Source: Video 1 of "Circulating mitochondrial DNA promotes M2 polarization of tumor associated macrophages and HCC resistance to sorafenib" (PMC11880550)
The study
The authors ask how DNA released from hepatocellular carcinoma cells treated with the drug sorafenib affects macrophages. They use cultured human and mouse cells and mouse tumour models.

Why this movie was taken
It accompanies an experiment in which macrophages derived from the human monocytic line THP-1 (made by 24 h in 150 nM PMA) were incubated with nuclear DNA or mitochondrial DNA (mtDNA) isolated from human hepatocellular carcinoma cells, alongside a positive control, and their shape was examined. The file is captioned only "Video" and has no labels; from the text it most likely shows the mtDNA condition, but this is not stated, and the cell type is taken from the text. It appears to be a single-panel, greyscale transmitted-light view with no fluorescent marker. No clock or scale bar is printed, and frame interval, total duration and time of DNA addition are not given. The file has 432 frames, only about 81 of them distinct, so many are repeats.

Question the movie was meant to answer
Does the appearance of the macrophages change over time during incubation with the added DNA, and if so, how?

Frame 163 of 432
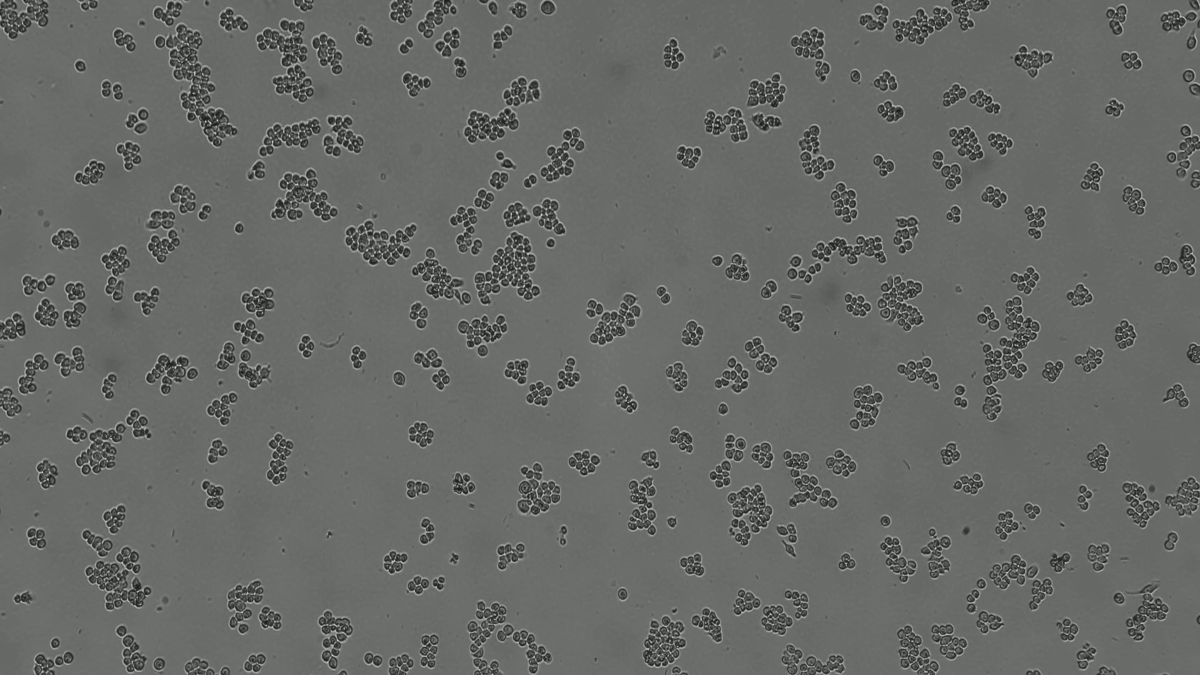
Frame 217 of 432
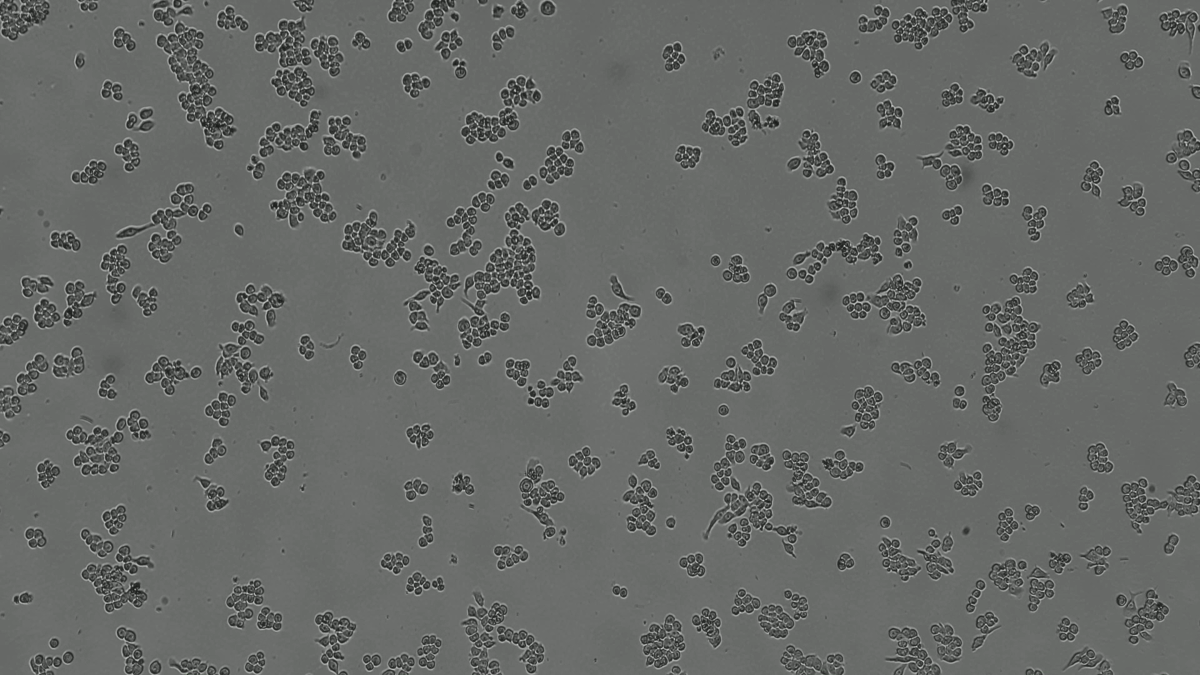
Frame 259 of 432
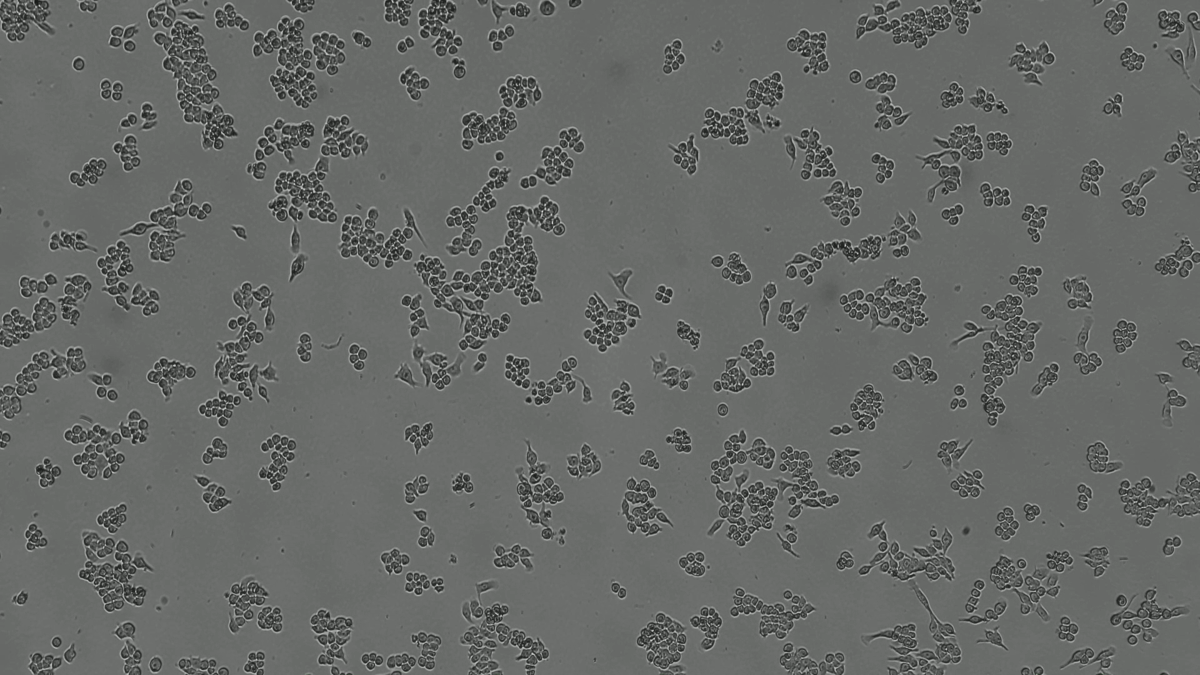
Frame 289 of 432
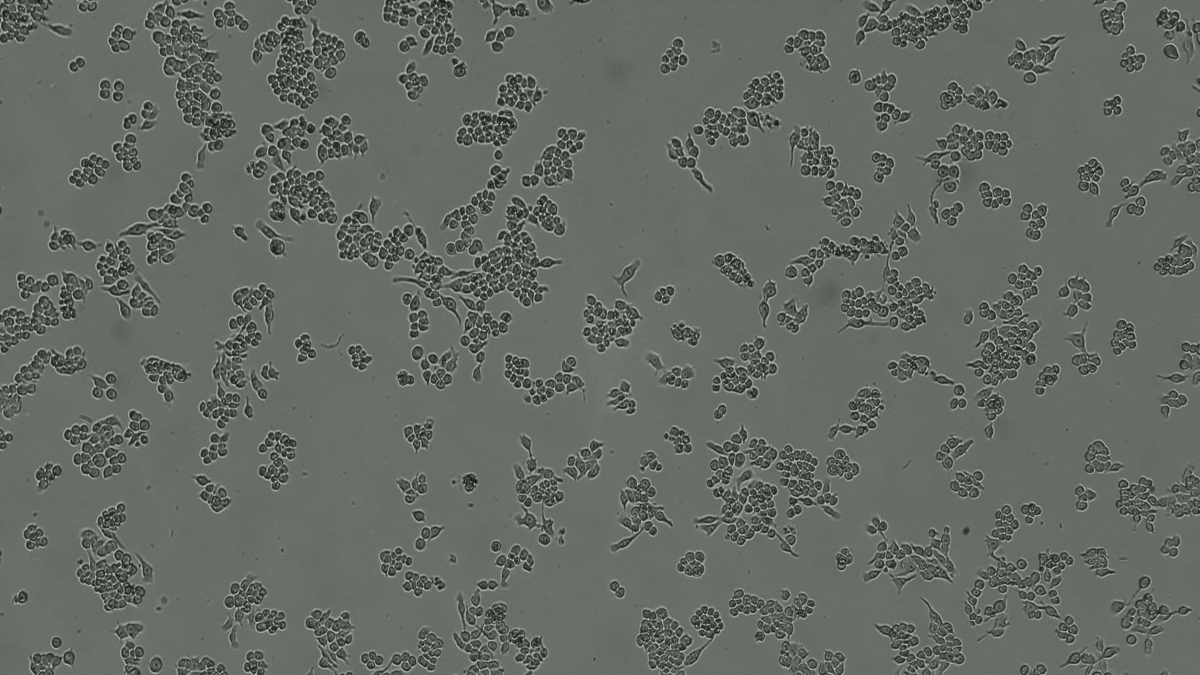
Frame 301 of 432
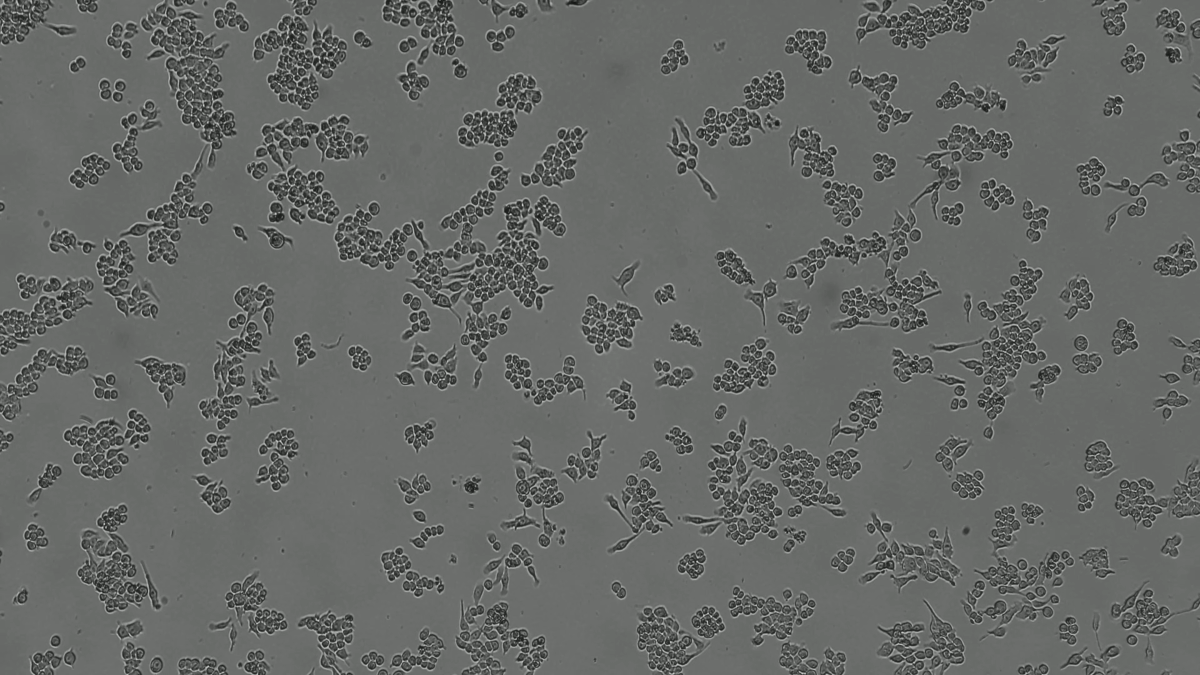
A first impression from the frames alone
Polarisation begins in the same window in large groups, small groups and solitary cells. Seen: before about frame 184 tapered cells are rare and mostly revert. Between about 184 and 257, spindles and points appear across the field in large clusters and small groups. A solitary cell beside a small group left of centre turns diamond-shaped by about 233, and a lone small cell elongates by about 257-259. Inference: a shared onset that includes cells without neighbours fits a common clock or a diffusible signal (delayed response to DNA, PMA maturation, conditioned medium) better than local crowding alone. Density could still act through factors accumulating in the medium. The cause cannot be assigned without an untreated control.

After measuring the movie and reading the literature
Dividing macrophages elongate gradually, whether alone or grouped
In this one movie without a control, 46 of 101 single cells and small-to-medium groups contained a stretched cell by the end of the proposed window; the change was gradual, occurred in lone cells too, and took place while the cells were dividing.

What cannot be tested comes first. This is the paper's only movie: there is no untreated, nuclear-DNA, density-series or medium-exchange movie, so no cause can be assigned. The paper's control image (Fig. S7A) could not be opened.

The first reader saw solitary cells, small groups and large clusters begin to elongate in one window, frames 184-257. The named cells are real: one lone round cell becomes diamond-shaped by about frame 230 and stays pointed or stellate; another tapers from about 241. Some spindles revert, before the window and within it.

"Window" is too strong. Of 101 objects, 5 had a tapered cell by frame 175, 18 by 217, 46 by 253 and 61 by 301. Rescoring shuffled crops with time hidden gave 51/101 at 253 and 6/101 at 145, agreeing on 94/101. Automatic measures rise until about frame 360, although one is flat in 181-216 and the other misses many spindles. The window is the foot of a long rise.

Elongation does not require neighbours: 3 of 8 true single cells had tapered by 253. Larger groups show a first spindle sooner, but their greater cell number is enough to explain it. The per-cell chance depends on group size with exponent -0.35 (-0.90 to 0.20), so strong promotion by group size is excluded, while equal chance and a moderate advantage of small groups both fit. Lone cells were in fact ahead of the equal-chance expectation, 3 against 1.3 (p=0.12). Local coverage showed no relation in either scoring, but weak effects are allowed. The largest clusters were viewed, not analysed.

What the finding missed is division: three followed four-cell groups become about eight, and detected cells rise from 466 to about 1576. PMA-treated THP-1 are reported largely to stop dividing, yet colony-forming, proliferating THP-1 macrophages are also reported. Cell identity and differentiation remain uncertain. Time, cell number and medium conditioning rise together.

Against my doubt about DNA, the text reports spindles with mtDNA and not nuclear DNA, and Fig. 6I shows elongated THP-1 cells after mtDNA. Nearest is this paper's own endpoint result; density effects on macrophage shape are known, in the opposite direction. What is left as new is the counted, gradual time course including lone cells, in one dividing field.

Judgement: gradual onset not requiring neighbours, 0.75; a sharp shared clock, 0.05; cause open.

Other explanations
1. Delayed response to mtDNA (authors' reading). For: the paper states spindles with mtDNA, no change with nuclear DNA; Fig. 6I shows rounder cells without and more elongated cells with mtDNA, in mtDNA-depleted THP-1 macrophages. Against: a few cells, endpoint, no matched movie; time of addition unknown; staggered onset. Staggering does not exclude it. About 0.4.
2. Local crowding or contact triggers elongation. For: larger groups show a spindle sooner. Against: cell number suffices; 3/8 single cells elongate; exponent CI -0.90 to 0.20 excludes strong promotion; no relation to coverage. About 0.1.
3. Crowding delays elongation. For: exponent point estimate negative, lone cells ahead (3 against 1.3 expected), some compact dense clusters, and iPSC macrophages are rounder at high density. Against: intervals include zero. About 0.25.
4. Sharp clock at frame 184. Against: 5/101 by 175, 18/101 by 217, 40/101 still negative at 301. About 0.05.
5. PMA maturation. For: THP-1 shape changes most at 48-96 h. Against: it follows a fall in proliferation there, while these cells divide; yet other work reports proliferating THP-1 macrophage colonies. About 0.2, overlapping.
6. RAW264.7 or incompletely differentiated cells. For: adherent, doubling colonies; the lab also uses RAW264.7. Against: text assigns the video to THP-1-derived macrophages. About 0.3, untestable.
7. Focus/splice artefact: tracked continuously, drift small. <0.03.

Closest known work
Nearest: PMC11880550 (source, opened passages). Same: spindle shape with mtDNA in these macrophages. Left as new: the counted time course, single cells included, and division throughout.
PMC10036771 (opened passages): THP-1 macrophages form colonies, proliferate and change function with density and neighbour distance; no spindle-onset time course found in the passages.
PMC9800520 (opened passages): density changes macrophage shape, and medium exchange alters inflammatory output; its iPSC macrophages are elongated at LOW density and rounder at high density, opposite to a rise with crowding here.
PMC7018708 (opened passages): RAW264.7 activation depends on density history and conditioned medium; no shape data in the passages.
PMC7347797 (opened passages): PMA-treated THP-1 change shape over 48-96 h but largely stop dividing; these cells divide.
PMC6755992 (search listing only, not opened): mtDNA stress and macrophage infiltration in liver cancer.

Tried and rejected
Opening-residue protrusion score: as high early as at frames 199-253 and missed visible spindles, not used. Tip detector: low sensitivity, trend only. Single-blob aspect ratio: contaminated by touching pairs early and flat in 181-216. Coverage at three radii: no relation, twice. My first claim of equal per-cell chance was narrowed after the exponent interval and the excess of single cells. A 30-min interval inferred from the tint at points 0 and 48 is unproven and not used. S7A could not be opened.

